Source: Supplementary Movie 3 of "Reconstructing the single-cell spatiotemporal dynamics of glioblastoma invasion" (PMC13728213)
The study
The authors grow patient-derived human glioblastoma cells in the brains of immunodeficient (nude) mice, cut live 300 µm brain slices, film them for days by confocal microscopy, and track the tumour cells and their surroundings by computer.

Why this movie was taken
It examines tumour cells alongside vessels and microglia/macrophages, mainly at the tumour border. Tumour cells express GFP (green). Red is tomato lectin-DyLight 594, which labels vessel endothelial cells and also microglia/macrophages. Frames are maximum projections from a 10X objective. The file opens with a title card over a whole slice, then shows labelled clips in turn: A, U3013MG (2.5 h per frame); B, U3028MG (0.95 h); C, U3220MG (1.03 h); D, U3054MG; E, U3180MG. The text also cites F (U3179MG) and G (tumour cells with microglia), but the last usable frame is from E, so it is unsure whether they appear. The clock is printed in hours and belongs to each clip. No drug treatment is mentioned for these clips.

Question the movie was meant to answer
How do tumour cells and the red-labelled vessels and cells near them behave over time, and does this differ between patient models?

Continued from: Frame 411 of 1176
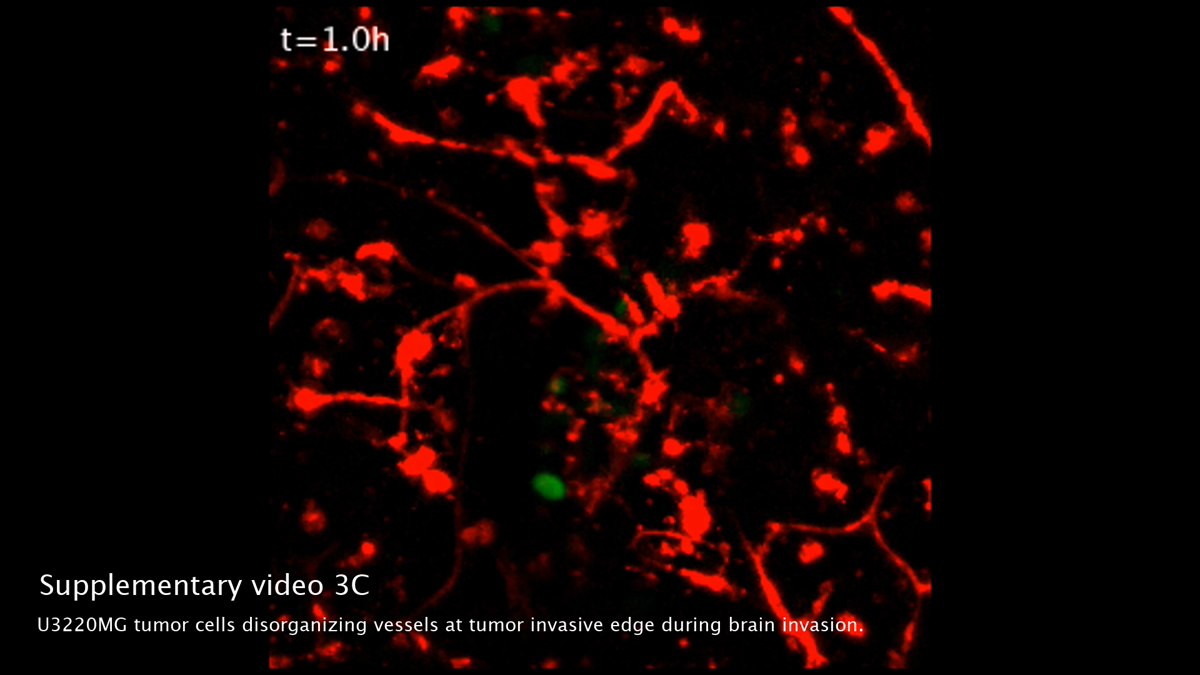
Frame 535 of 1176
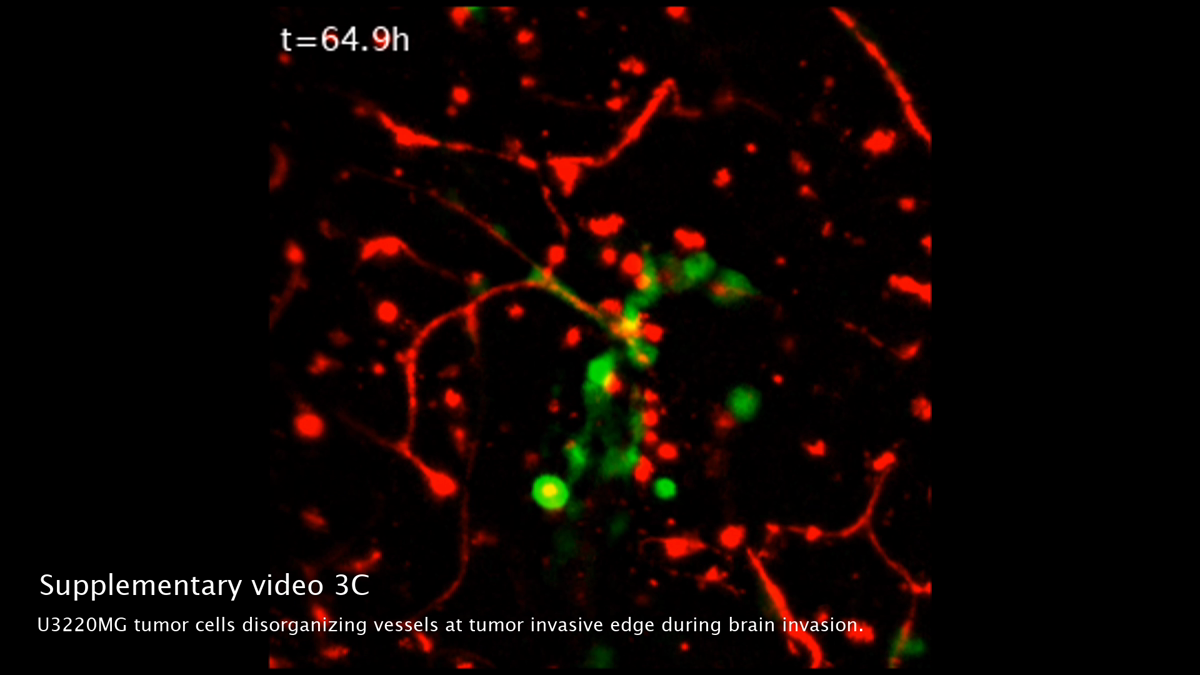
U3220MG cells build a local chain along the host vascular tracks while much of the surrounding capillary bed survives. GFP rises gradually from the first hours along both routes leaving the central fork, at least doubling by about 22 h. The vessel trunk back toward its next branch point gains GFP later, from about 34 h, and is coated by 64.9 h, consistent with vessel co-option. Gradual filling probably combines migration, division and rising GFP.

The descending branch had already largely broken up by 12.4 h, before most of that build-up, so dense tumour cover did not cause its initial loss; the central arc and several outer vessels persist. Lectin signal steps up across the field at 49.4 h while GFP does not, so the staining or its display probably changed, and vessel brightness cannot be compared across that point.

Lectin-positive cells round up within 12 h across the field, even far from GFP-positive cells, favouring a myeloid response to slicing over swollen endothelium. Many then stay beside the tumour chain.

The bright oval tumour cell barely moves, so a brief pause between migratory steps looks unlikely. A lectin-positive body reaches its edge by about 33 h and is centred within its outline by 64.9 h, suggesting engulfment by one partner, though overlap in depth could produce this.

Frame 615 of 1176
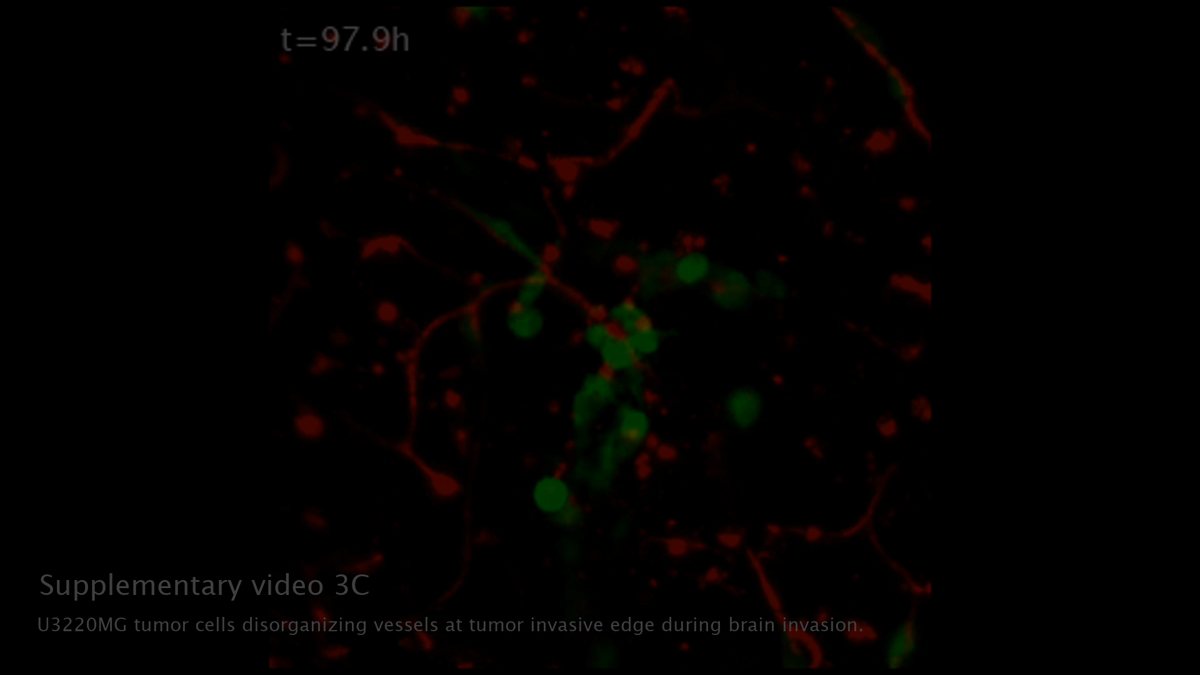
U3220MG cells use the surviving vessels as tracks without dismantling them. The tumour cell coating the trunk at 64.9 h passes the upper branch point by about 72 h, and a spindle cell lies along the thin branch beyond it from about 74 h. The trunk it leaves behind is still continuous, which fits migration by adhesion to the vessel wall. Spindle cells also lie on two outer vessels. The central arc persists, so the caption's vessel disorganization is at most local here.

At the central fork, tumour cells compact into a rounded cluster around lectin-positive bodies, perhaps through tighter adhesion or division. A new rounded cell appears below the upper branch point between 92.7 and 97.9 h, probably by arriving along the vessel or from another depth.

The lectin-positive body inside the bright oval cell's outline moves to its edge by 73 h and lies outside as a separate compact body by 75 h, while the tumour cell briefly bulges on its opposite side at 74.2 h. The body leaves whole, so it was not digested: it was probably a myeloid cell passing over or under the tumour cell, or less likely one released again. One compact lectin-positive body near the chain breaks into globules, perhaps a dying phagocyte. The final dimming is a fade.

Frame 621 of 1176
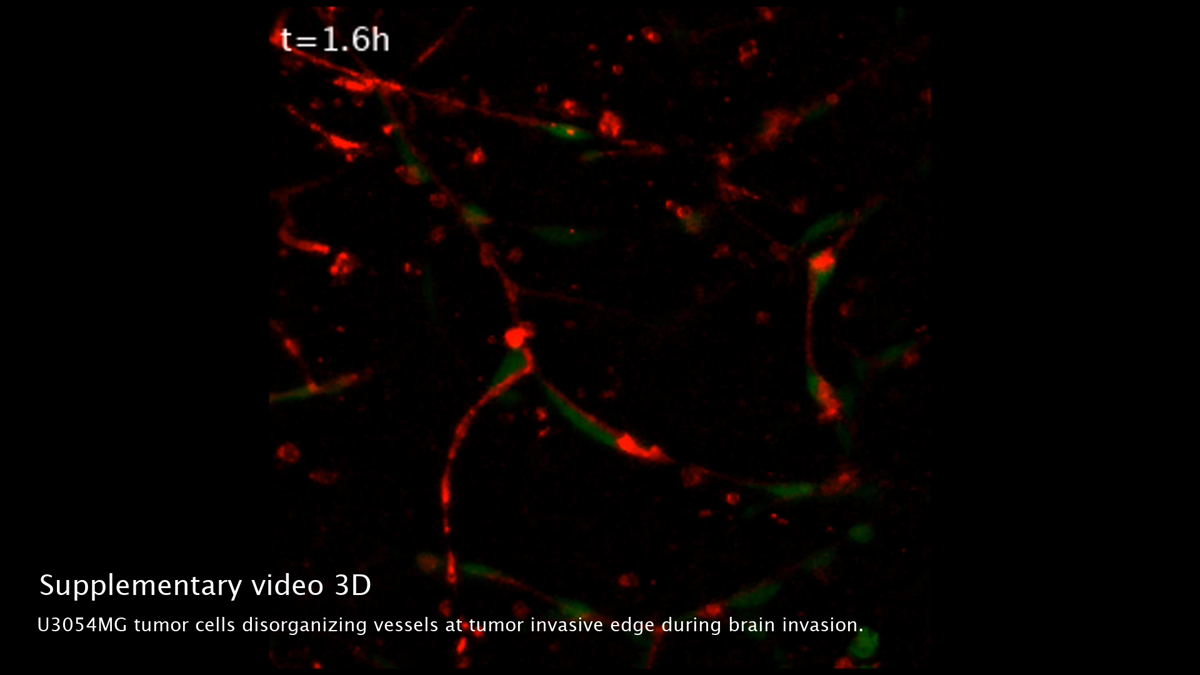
A fourth patient model, U3054MG, starts with perivascular invasion already established: at 1.6 h many dim, spindle-shaped tumour cells lie lengthwise along host capillaries, with only a few between them. One fills the crook of the central fork and another stretches along a branch leaving it, as expected if the cells adhere to the vessel wall or its basement membrane and use it as a track. This is a far more vessel-bound start than in the other three models, though one still cannot show migration.

The endothelium remains connected around the fork, but one descending branch breaks into beads farther along, where no GFP-positive cell is visible. Slicing or lost flow could therefore contribute again, although earlier tumour contact cannot be excluded.

Bright lectin-positive swellings at the fork and on vessels are probably perivascular macrophages or distorted endothelium. Granular, sometimes ring-like bodies nearby resemble phagocytes holding lectin in vesicles. Small lectin spots over some tumour cells could be uptake or projection overlap.

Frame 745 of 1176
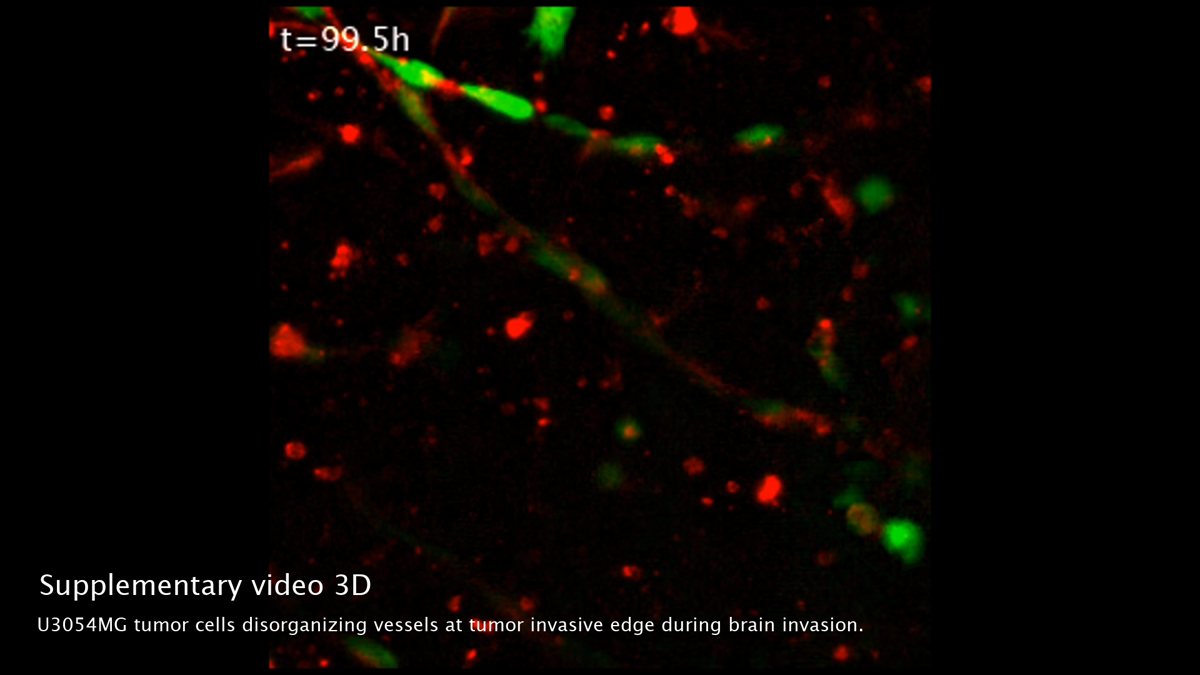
U3054MG cells use the vessels as tracks and also leave them, while the vessels are mechanically remodelled, something the earlier models did not show through a fork. Until about 33 h the central fork holds its place; from 34.8 h to about 68 h it is drawn away from a bright lectin-positive body that stays put, so this is not slice drift. One tumour cell, rounded between vessels from about 20 h, meets the fork just as the displacement begins, crosses it, covers about five body lengths in 6 h and settles low on the descending arm. That timing may be coincidence.

Tumour cells also lie along the arms. They could pull on the wall themselves or make pericytes contract: in other work glioblastoma cells bend and drag brain-slice vessels with actin-based extensions that alter pericyte contraction (PMC4102477). The thinning descending arm parts from the fork between 83.7 and 85.3 h, and by 99.5 h the trunk and remaining arm form one nearly straight line, as expected of a tensioned vessel freed from one anchor.

The outer vertical vessel has fragmented by about 50 h, and the lower vessels are mostly gone by the end. Tumour cells persist as a brighter chain along the upper vessel route, while others are rounded near lost segments. The body left behind was a separate cell, probably a macrophage, rather than distorted endothelium.

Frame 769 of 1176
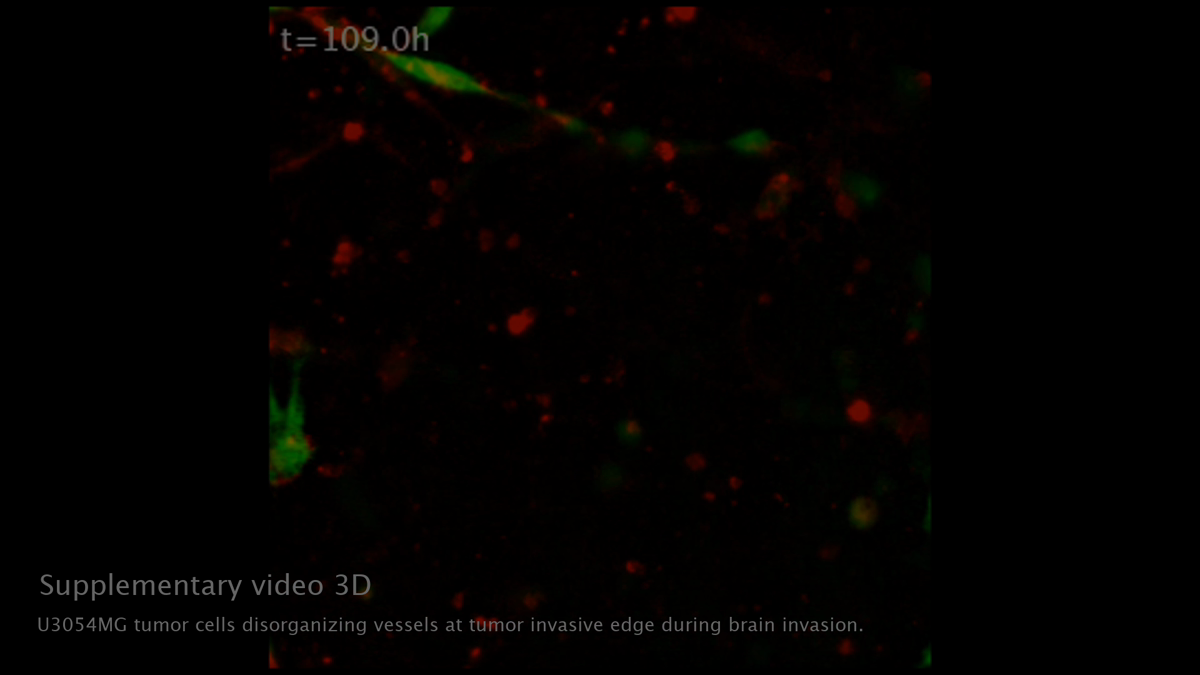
The U3054MG vessel that had been pulled nearly straight now fails abruptly, which supports my view that it was under tension. It still crosses the field at 102.7 h, dimmer and with a side link to the upper route. One time point later, at 104.3 h, its long stretch is gone: the near stump, carrying both labels, has drawn back into a wedge against the upper route, and the far stump lies curled as a faint lectin-positive arc on the opposite side. Neighbouring lectin-positive bodies stay in place, so slice drift does not explain it. Two stumps withdrawing in opposite directions within 1.6 h is what a taut vessel does when it snaps, and fits less well with simple fading or collapse out of the imaged depth. Tumour cells attached to the near stump move with it, and the wedge thins to a strand by 109.0 h.

Tumour cells remain stretched along the upper route. A large branched tumour cell enters away from any clear vessel and by 109.0 h extends two long processes toward a lectin-positive body, so vessel guidance is not obligatory here. One compact lectin-positive cell, probably a macrophage, appears to migrate across the far side while most others stay put. The final dimming is a fade.

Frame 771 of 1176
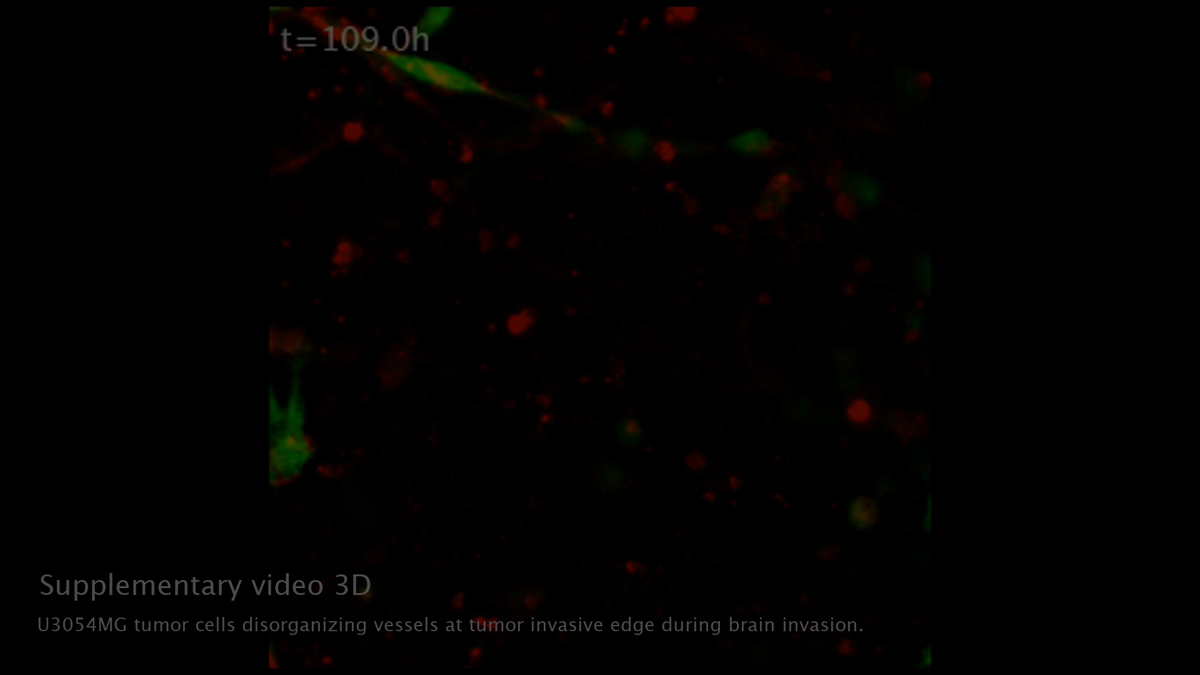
The slice does not change here: the clock stays at 109.0 h, every cell keeps its place, and both labels dim together, so this is the clip fading out rather than loss of GFP or lectin.

The held time point shows the state in which U3054MG leaves the tissue. Most of the capillary bed is reduced to scattered lectin-positive bodies, probably phagocytes and endothelial debris. Thin lectin-positive strands still run below the upper route, one ending at a compact body, so breakdown is extensive but incomplete. Along that route a long spindle-shaped tumour cell tapers toward smaller, dimmer GFP-positive cells in series, as expected if they still adhere to the same vessel remnant or its basement membrane. Away from it, a few rounded GFP-positive cells overlap lectin signal. They could be tumour cells that lost their track, or phagocytes holding tumour material, and a still projection cannot separate these.

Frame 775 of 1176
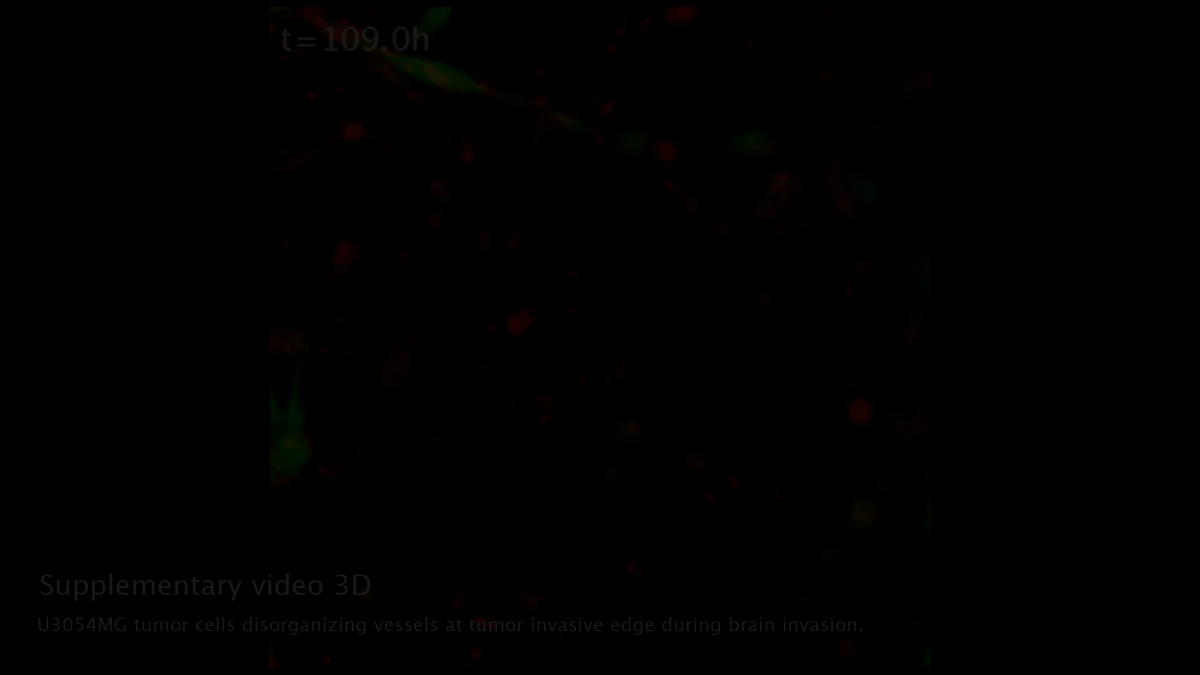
The U3054MG slice does not change here. The clock holds at 109.0 h, every tumour cell and lectin-positive body keeps its position and outline, and GFP, lectin and caption dim together. The loss of the faintest signals is therefore the clip fading out, not cell death or further vessel breakdown.

The held time point adds one detail to the final state. A very dim GFP-positive band leaves the upper vessel route and runs beside a lectin-positive strand toward a pair of compact lectin-positive bodies. It is probably a thin tumour-cell process, or a cell lying deeper, still following a vessel remnant, so tumour contact with the broken bed may extend beyond the bright chain. The large branched tumour cell at the edge still has a process touching or overlapping a lectin-positive patch. Whether that is adhesion to a macrophage or vessel debris, or only overlap in depth, a single projection cannot show.

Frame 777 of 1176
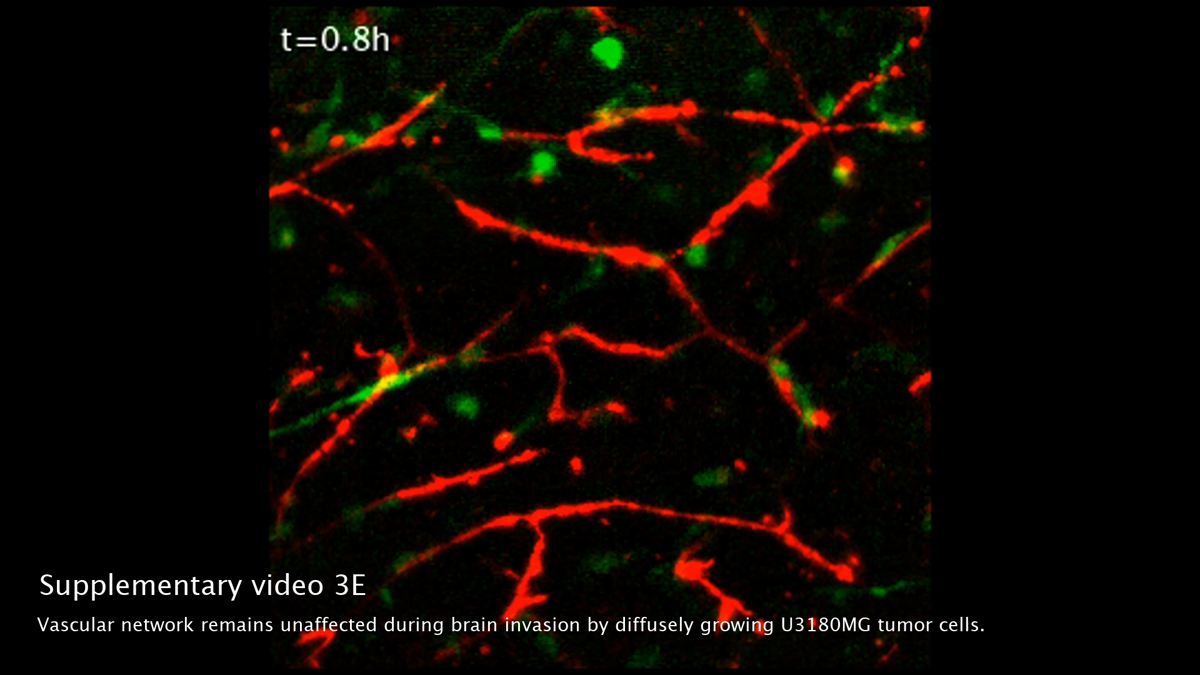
A fifth patient model, U3180MG, starts with tumour cells already dispersed through a well-populated capillary bed. At 0.8 h, GFP-positive cells occupy most of the field without a dense front. Some are stretched along vessels, including a long, thin cell crossing a fork and another along a short terminal branch, consistent with adhesion to the vessel wall. Others, including two bright rounded cells, lie in the parenchyma between vessels, so the distribution is mixed rather than strongly vessel-bound as at the U3054MG start.

The endothelium forms long, connected tubes despite these tumour cells, so their presence alone has not broken up the bed. It is not pristine: several tubes end bluntly, and one arm narrows to beads at the central fork beside a rounded tumour cell. Slicing, lost flow or tumour contact could explain that. Compact lectin-positive bodies, probably macrophages, are scattered rather than massed. The caption says the network stays unaffected; persistence of these forks would test that.

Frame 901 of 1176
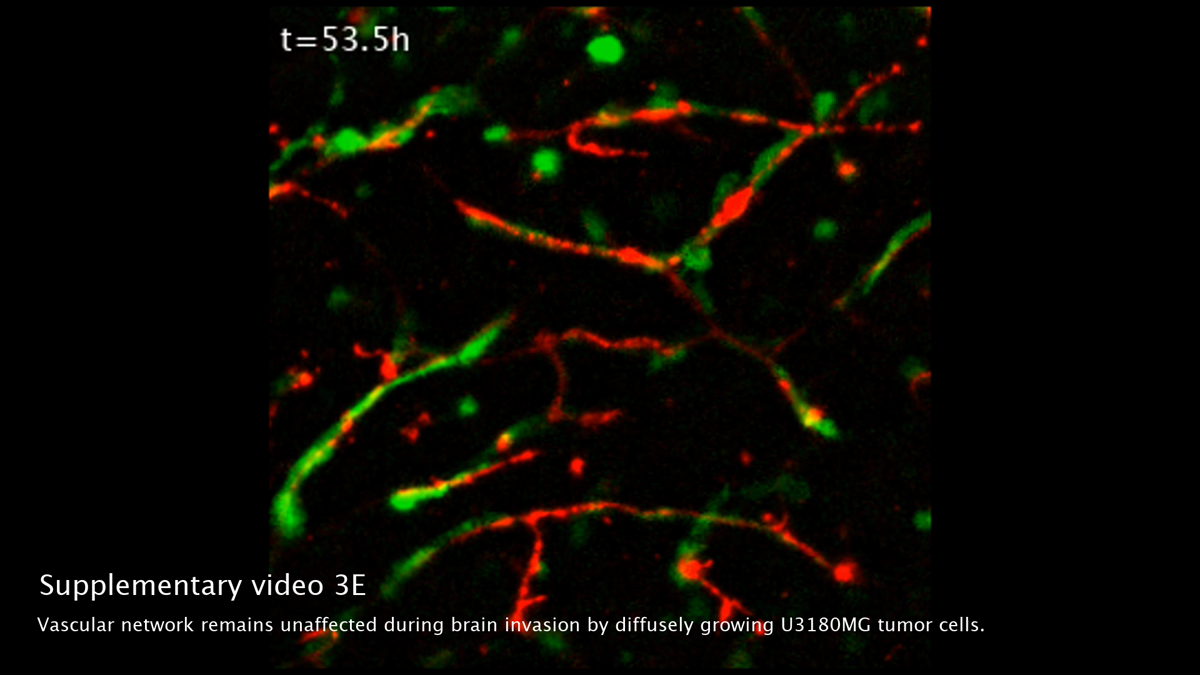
U3180MG cells use this capillary bed as a track for two days while its architecture holds, unlike the pulled and broken vessels of U3054MG. The central fork, hairpin and lower arc all keep their positions and connections. Tumour cells increasingly stretch along them: a long cell reaches the right arm of the fork from the parenchyma at about 25 h and lies along it by 28 h, and by 53.5 h tumour cells nearly sheathe the lower left vessel. Others occupy the ends of the lower vessels, consistent with adhesion to wall or basement membrane without enough pull to displace it.

"Unaffected" is slightly too strong, because several capillaries thin or turn finely beaded and one hair-thin link almost disappears. Lost flow, bleaching or lectin loss could explain this as readily as tumour contact.

Two bright rounded cells and the one at the fork barely move, although small GFP-positive bodies or short processes appear beside the bright ones at about 12 and 28 h, so they may still probe or bleb. A fairly stationary population thus coexists with the mobile spindle cells. The lectin-positive swelling on the right arm becomes spindle-shaped and shifts slightly toward the fork, probably a perivascular macrophage.

